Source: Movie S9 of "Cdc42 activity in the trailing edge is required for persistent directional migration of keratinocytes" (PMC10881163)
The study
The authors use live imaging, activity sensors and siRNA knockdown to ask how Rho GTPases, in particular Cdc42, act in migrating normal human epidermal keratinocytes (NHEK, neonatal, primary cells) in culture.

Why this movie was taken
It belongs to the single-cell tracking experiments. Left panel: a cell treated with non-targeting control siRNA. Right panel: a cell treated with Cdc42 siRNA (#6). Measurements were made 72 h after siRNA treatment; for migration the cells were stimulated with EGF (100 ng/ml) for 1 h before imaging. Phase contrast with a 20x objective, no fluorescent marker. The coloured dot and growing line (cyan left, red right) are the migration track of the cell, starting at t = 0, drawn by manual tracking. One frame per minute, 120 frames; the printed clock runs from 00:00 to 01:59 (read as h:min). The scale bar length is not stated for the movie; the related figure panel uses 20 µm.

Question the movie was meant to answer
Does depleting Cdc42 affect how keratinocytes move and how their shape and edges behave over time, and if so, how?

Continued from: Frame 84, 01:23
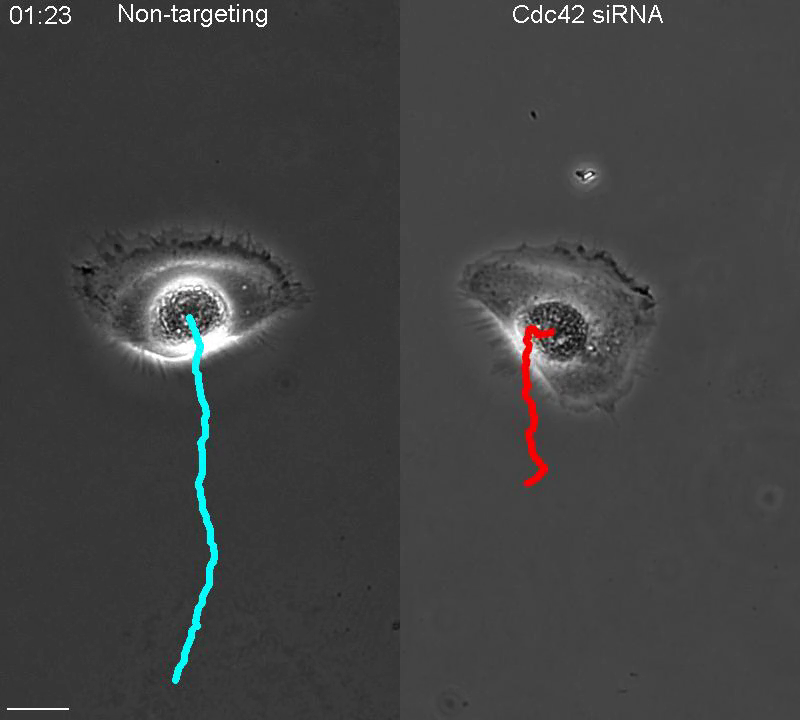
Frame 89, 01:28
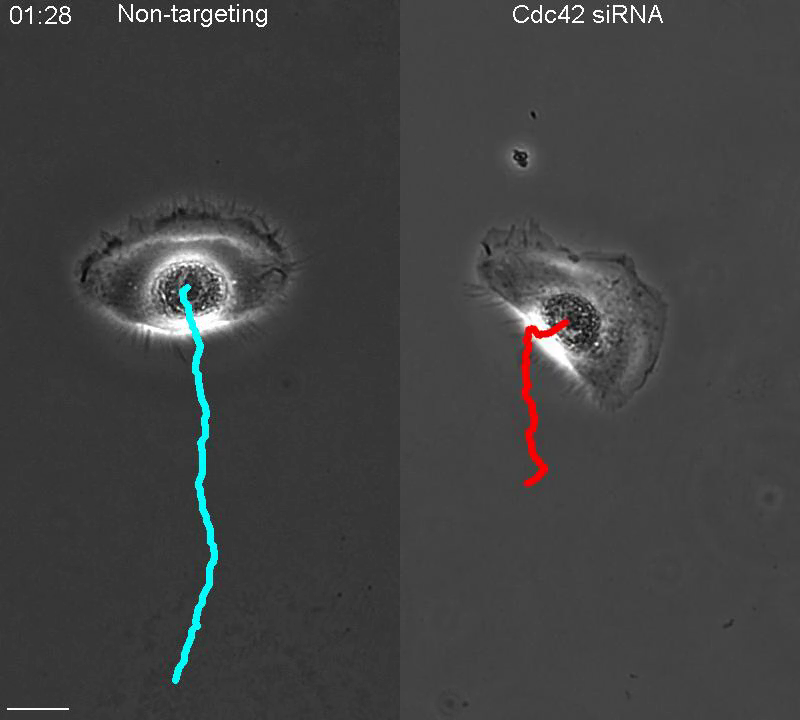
The Cdc42-depleted cell consolidates the rear it began rebuilding at its last turn. The bright patch beside the nucleus strengthens and extends along the base of the lobe that broke out around 01:09, forming one long, nearly straight rear margin, probably as actomyosin assembles where protrusion had been allowed. That lobe becomes a tapering flank. As this margin forms, the nucleus speeds up to about 70% of the control's distance, and its path curves back toward the earlier heading, so the turn is settling on a diagonal. The rear gains far more than the front, so contraction is probably leading this recovery. The front is not yet unified: from about 01:27 one end ruffles and spreads a thin, spiky sheet, leaving a shallow notch beside the main lamella, so local Rac–Arp2/3 activity probably remains uneven.

The control cell's front gains somewhat more than its nucleus and rear, lengthening the fan slightly. Its two corners alternately push out ruffled points and draw in, while the rear stays smooth and bright, so corner activity does not disturb its axis.

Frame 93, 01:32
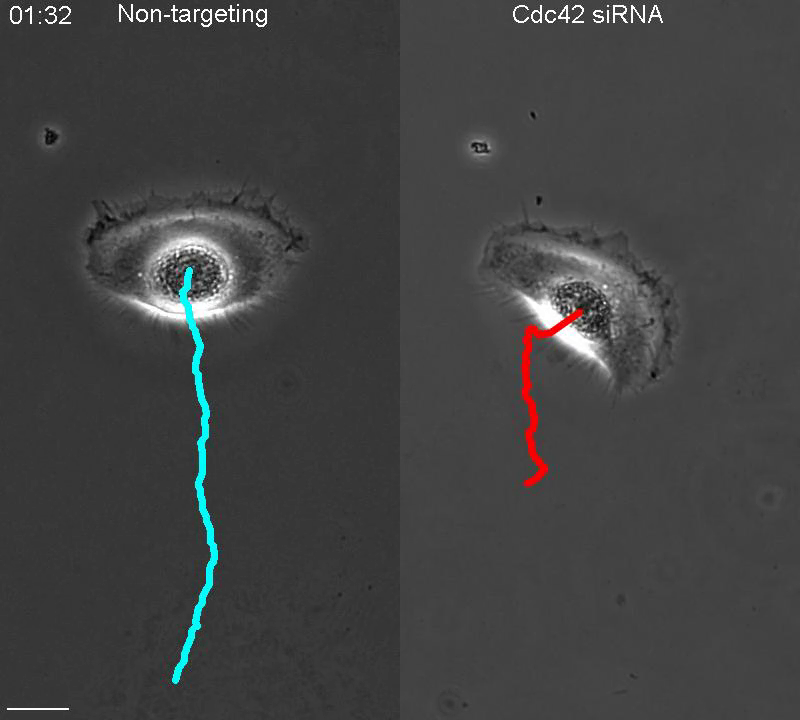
The Cdc42-depleted cell again resolves into a single front, and for the first time its crawling outpaces the control's. Lamella fills the shallow notch I noted at 01:28, mostly by 01:30, so a continuous, ruffled rim now arcs around the nucleus. Opposite it, the bright rear lengthens along the nucleus and turns slightly concave, while the tapering flank left by the old rear breakout draws in, trailing fine retraction fibres. Probably actomyosin contraction now spans the whole rear as Rac–Arp2/3 activity joins up along the front. The nucleus moves somewhat farther than the control's, which has slowed, on a nearly straight diagonal, supporting that axis. As around 00:48, the depleted cell can regain a working crescent after a breakout; what sets it apart so far is how often that state is lost.

The control cell's rear and nucleus gain more than its front, shortening the fan slightly. Its corners ruffle darkly and shift forward, but the smooth rear holds.

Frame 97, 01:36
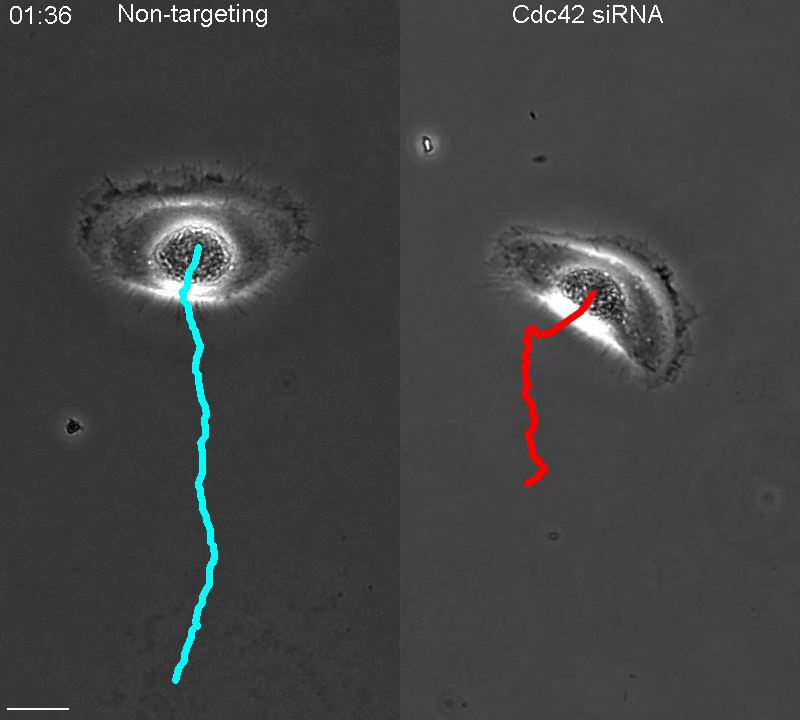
The Cdc42-depleted cell holds its rebuilt axis and moves more by drawing up its rear than by extending its front. The thick, bright rear margin and the nucleus advance while the front gains less, so the crescent narrows slightly, most likely because actomyosin contraction outpaces net protrusion. The front is not inactive: by 01:34 its rim folds into one long, dark ruffle, which breaks up as a thin, spiky sheet respreads by 01:36. Probably lamellipodium lifts before adhesions secure it, and Rac–Arp2/3 activity then renews the sheet. The bright ridge behind the rim sharpens, perhaps as lamella piles up and thickens. The nucleus covers about as much ground as the control's, its path curving back toward the original heading, and the rear stays smooth.

The control cell's front gains slightly more than its nucleus and rear. Ruffles at its corners give way to a broad, thin, spiky rim by 01:36, and the path veers gently. Both cells now crawl as single-fronted crescents, so depletion produces no speed defect here.

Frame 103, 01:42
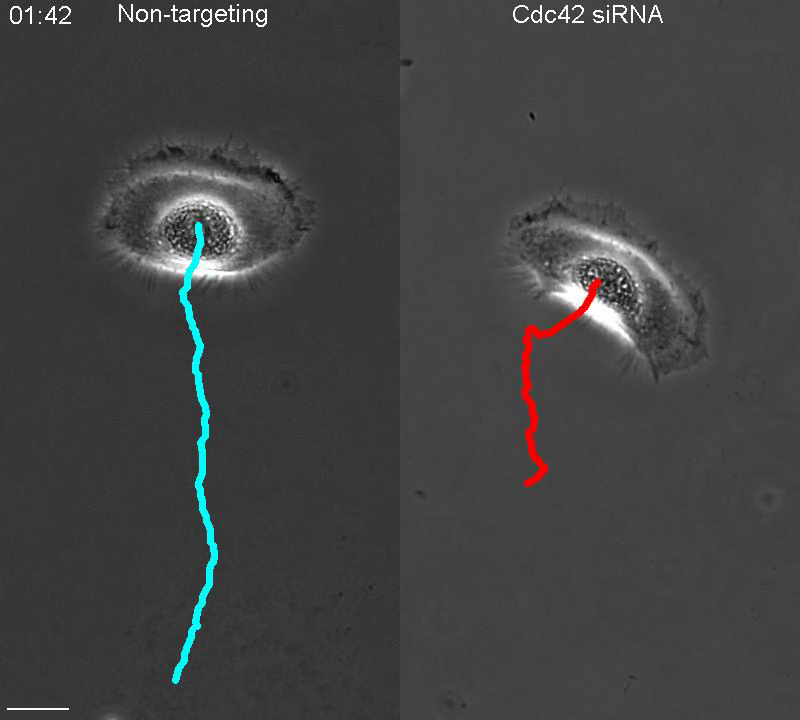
The Cdc42-depleted cell slows again, this time with its body lagging while its front keeps working. Its nucleus gains little until about 01:40, then picks up, covering about three-fifths of the control's distance overall. The bright rear becomes more concave, with spiky, fibre-trailing corners lagging on either side. Contraction is probably pulling at the centre while adhesions hold the corners. In front, the dark ruffle on one flank subsides by about 01:40 into a thin, angular sheet, and from about 01:40 a spiky lamella spreads on the other, facing the original heading. Fresh front sheets thus appear just as the body starts moving again, so local Rac–Arp2/3 activity may be helping to steer and restart it. No new protrusion breaks through the rear, so polarity holds and the slowing alone is not clearly a defect.

The control cell advances evenly: its front spreads a thin sheet by 01:39 while nucleus and rear keep moving along the same axis. One lateral tip draws in as front ruffles come and go.

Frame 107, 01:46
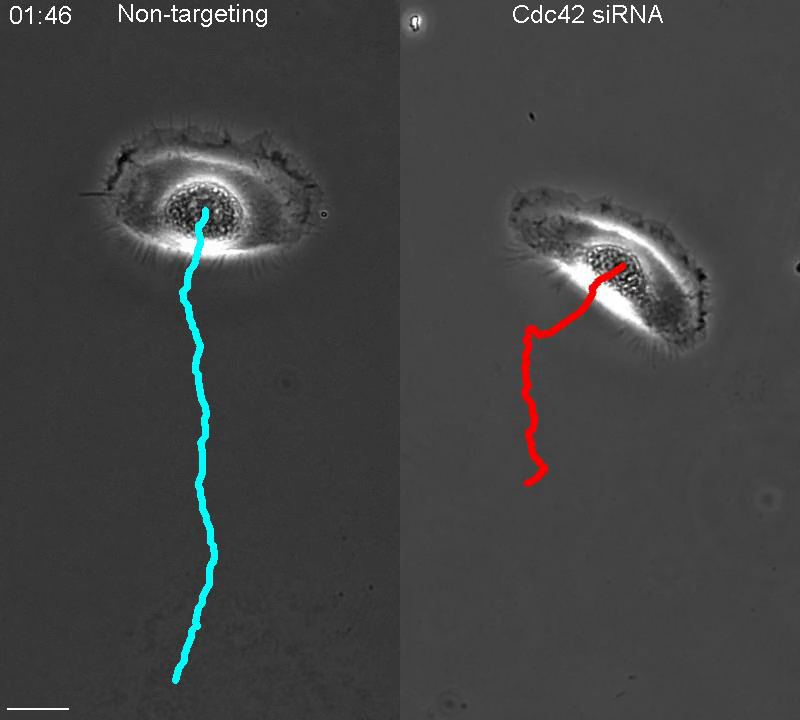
The Cdc42-depleted cell releases the rear corners that lagged at 01:42, and its body keeps moving, so the slow spell was brief. The corner farther along the rear draws in mostly by 01:44 and rounds off, the concave rear straightens and stays bright, and fine retraction fibres trail at both ends. Probably adhesions yielded under actomyosin tension. The front gains slightly less than the rear, so the crescent narrows a little and the bright ridge behind its rim sharpens. One flank ruffles darkly at 01:44 and becomes a smooth thin sheet by 01:46, as the opposite flank folds instead, so Rac–Arp2/3 activity probably shifts between them. The nucleus covers about four-fifths of the control's distance; the track's longer last step partly reflects the marker moving to the nucleus's leading side.

The control cell's front, nucleus and rear advance together. One corner's pointed ruffle subsides after 01:44, and by 01:46 the other ruffles, with a long thin spike beside it. Both rears remain smooth, so neither cell loses polarity here.

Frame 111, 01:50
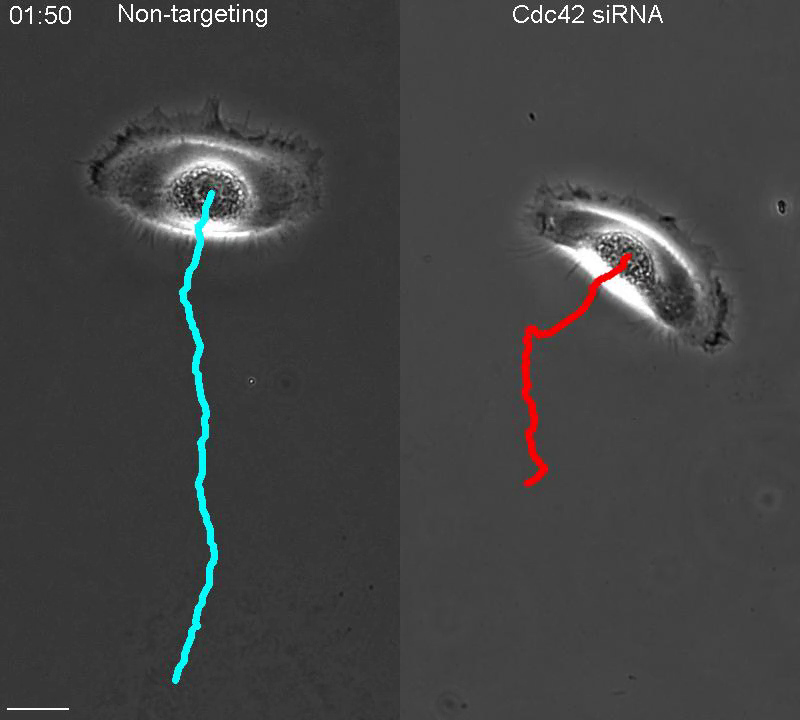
The Cdc42-depleted cell keeps its single-fronted crescent but biases its protrusion toward one flank. There a thin, angular sheet extends by 01:47, folds into a dark ruffle over the next two minutes and still ends farther out, while the opposite tip ruffles and draws in. Rac–Arp2/3 activity is probably stronger on the gaining flank, with myosin-driven retraction on the other, so the crescent slips sideways. The rear stays smooth and bright and advances with the nucleus, while the crest gains less. The nucleus covers about three-quarters of the control's distance; the track's last segment looks shorter because its marker returns from the nucleus's leading side toward its middle.

The control cell's front, nucleus and rear advance together. One corner throws out a spiky ruffle at 01:47 that folds back within a minute and then flattens, and a pointed spike rises at the crest by 01:50. Edge collapse thus occurs in both cells without costing either its axis, so it does not explain the earlier rear breakouts.

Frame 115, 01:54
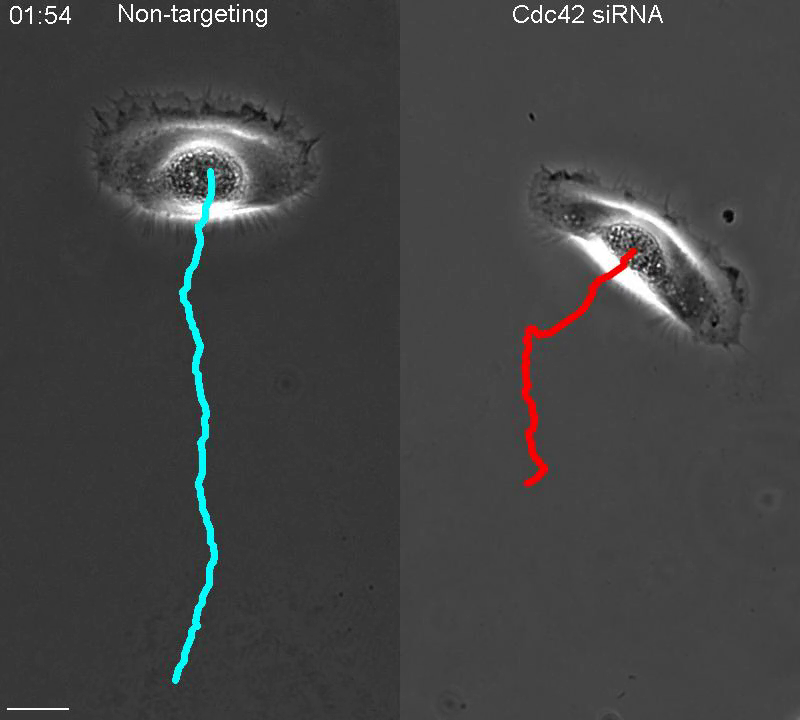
The Cdc42-depleted cell keeps one front but puts its protrusion into both flanks, stretching across its direction of travel. The flank that was gaining at 01:50 replaces its dark ruffle with thinner lamella and reaches farther out. The opposite tip, which had been drawing in, also spreads a broader sheet by 01:54, so the sideways slip I described has given way to widening. The crest gains little while the straight, bright rear edges forward, keeping the crescent narrow. Probably Rac–Arp2/3 activity pushes mainly at the ends as actomyosin flattens the back. The nucleus covers about two-thirds of the control's distance, but no protrusion breaks through the rear, so this is slower movement with polarity intact.

The control cell's front, nucleus and rear advance by similar amounts. One pointed corner rounds off after 01:52 and its front shoulder spreads a thin, spiky sheet by 01:54, making the leading edge broader. A ruffle near the other corner flattens and a new one forms at the front, yet the smooth rear and heading hold.

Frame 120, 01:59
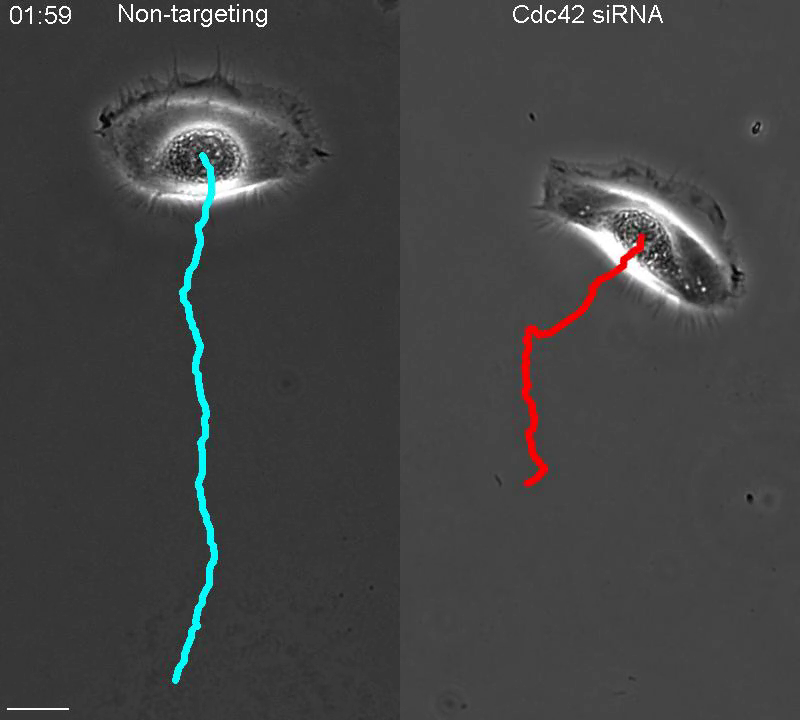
The Cdc42-depleted cell stops widening and pushes along its crest again while holding its axis. A thin sheet spreads beyond the bright ridge that had nearly lined the front, probably renewed Rac–Arp2/3 activity. The flank it had been extending draws in from about 01:56 to a blunt margin, leaving retraction fibres, as its forward corner ruffles; the opposite tip becomes more angular. The nucleus covers roughly 60–80% of the control's distance, turning toward its original heading, and the rear stays smooth.

The control cell's front spreads somewhat ahead of its nucleus and rear, with long spikes rising from its crest while its corners ruffle.

Over two hours, the depleted cell's net displacement is only about half the control's. Its slowest stretches and sharpest turns cluster around the two rear breakouts, when its nucleus fell to about a quarter to a third of the control's speed, whereas the control's rear never broke. In this pair, depletion spares protrusion, contraction and crescent-shaped crawling, but coincides with unstable polarity and poorer persistence. Many cells are needed to attribute that to Cdc42.

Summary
Each keratinocyte crawls by pairing protrusion at one edge, probably driven by Rac and Arp2/3, with contraction at the opposite edge, probably actomyosin. Neither activity was labelled. The control cell kept one front and a smooth rear for two hours. Its nucleus advanced without pausing, fastest around 01:05–01:25, and ruffles collapsed without costing it the axis. The Cdc42-depleted cell started polarized, then a lamella broke through its rear around 00:08, its nucleus slowed to about a third of the control's speed, and by 00:20 the cell was triangular. It rebuilt a rear elsewhere by 00:35 and was a single-fronted crescent by 00:48. It then slowed from about 00:58, its rear weakened at 01:07 and broke out again from 01:09, giving opposing lamellae by 01:18 as the nucleus began to drift sideways. A new rear beside the nucleus, clearest from 01:21, completed the turn, and the crescent was restored by 01:32. It held to 01:59, although the cell moved unevenly and protruded now at its flanks, now at its crest.

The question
Partly. In this pair, the depleted cell ends about half as far from its start as the control (01:59). Most of that deficit is a shorter path, roughly 60% of the control's (about 0.9 against 1.4 µm/min if the bar is 20 µm), and the rest is turning. About three-fifths of the path shortfall builds up around the rear breakouts (00:05–00:20 and 01:00–01:25), which also bring the sharpest turns, while the control's rear stays closed. The second slowdown starts before the visible breakout (01:02), so breakouts may be one sign of a failing rear and not the whole cause. The depleted cell can still form a crescent and crawl (00:48, 01:36), even matching or briefly outpacing the control (01:32). Depletion thus coincides with slower net movement and unstable polarity, not loss of protrusion or contraction. With one cell each and residual Cdc42 unknown, the movie cannot establish cause.

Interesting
1. The rear opens beside or beneath the nucleus both times. In this study's sensor movies, active Cdc42 is brightest along the keratinocyte rear and weaker there after depletion. It may hold the rear closed directly, since MRCK kinases link Cdc42 to myosin (PMC3940853). In neutrophil-like cells, Cdc42 loss also gives multiple protrusions, but there Cdc42 sits at the front (PMC11795228). The breakouts are clear; the mechanism is a guess. Count breakouts in many cells using a second siRNA and siRNA-resistant Cdc42 rescue, with Rac and myosin reporters; inhibit MRCK and ROCK separately.

2. A new bright, retracting rear accompanies both recoveries. In the first (00:20–00:35) and again by 01:28, the rear gains much more than the front. Contraction may re-establish the axis before the front reorganizes. It also means depletion does not abolish contraction, so another pathway, perhaps Rho–ROCK, may rebuild the rear. I am moderately sure of the order the first time, less so the second, when the nucleus drifted before the new margin was clear. Image myosin II alongside the edge, and inhibit it locally during recovery.

3. Fine spikes persist after depletion (01:12, 01:36). Keratinocytes may build them without Cdc42, through formins or other GTPases, or residual Cdc42 may suffice. Some may be retraction fibres. I am sure spikes persist, unsure what they are. Image actin and fascin in knockout cells, and inhibit formins.

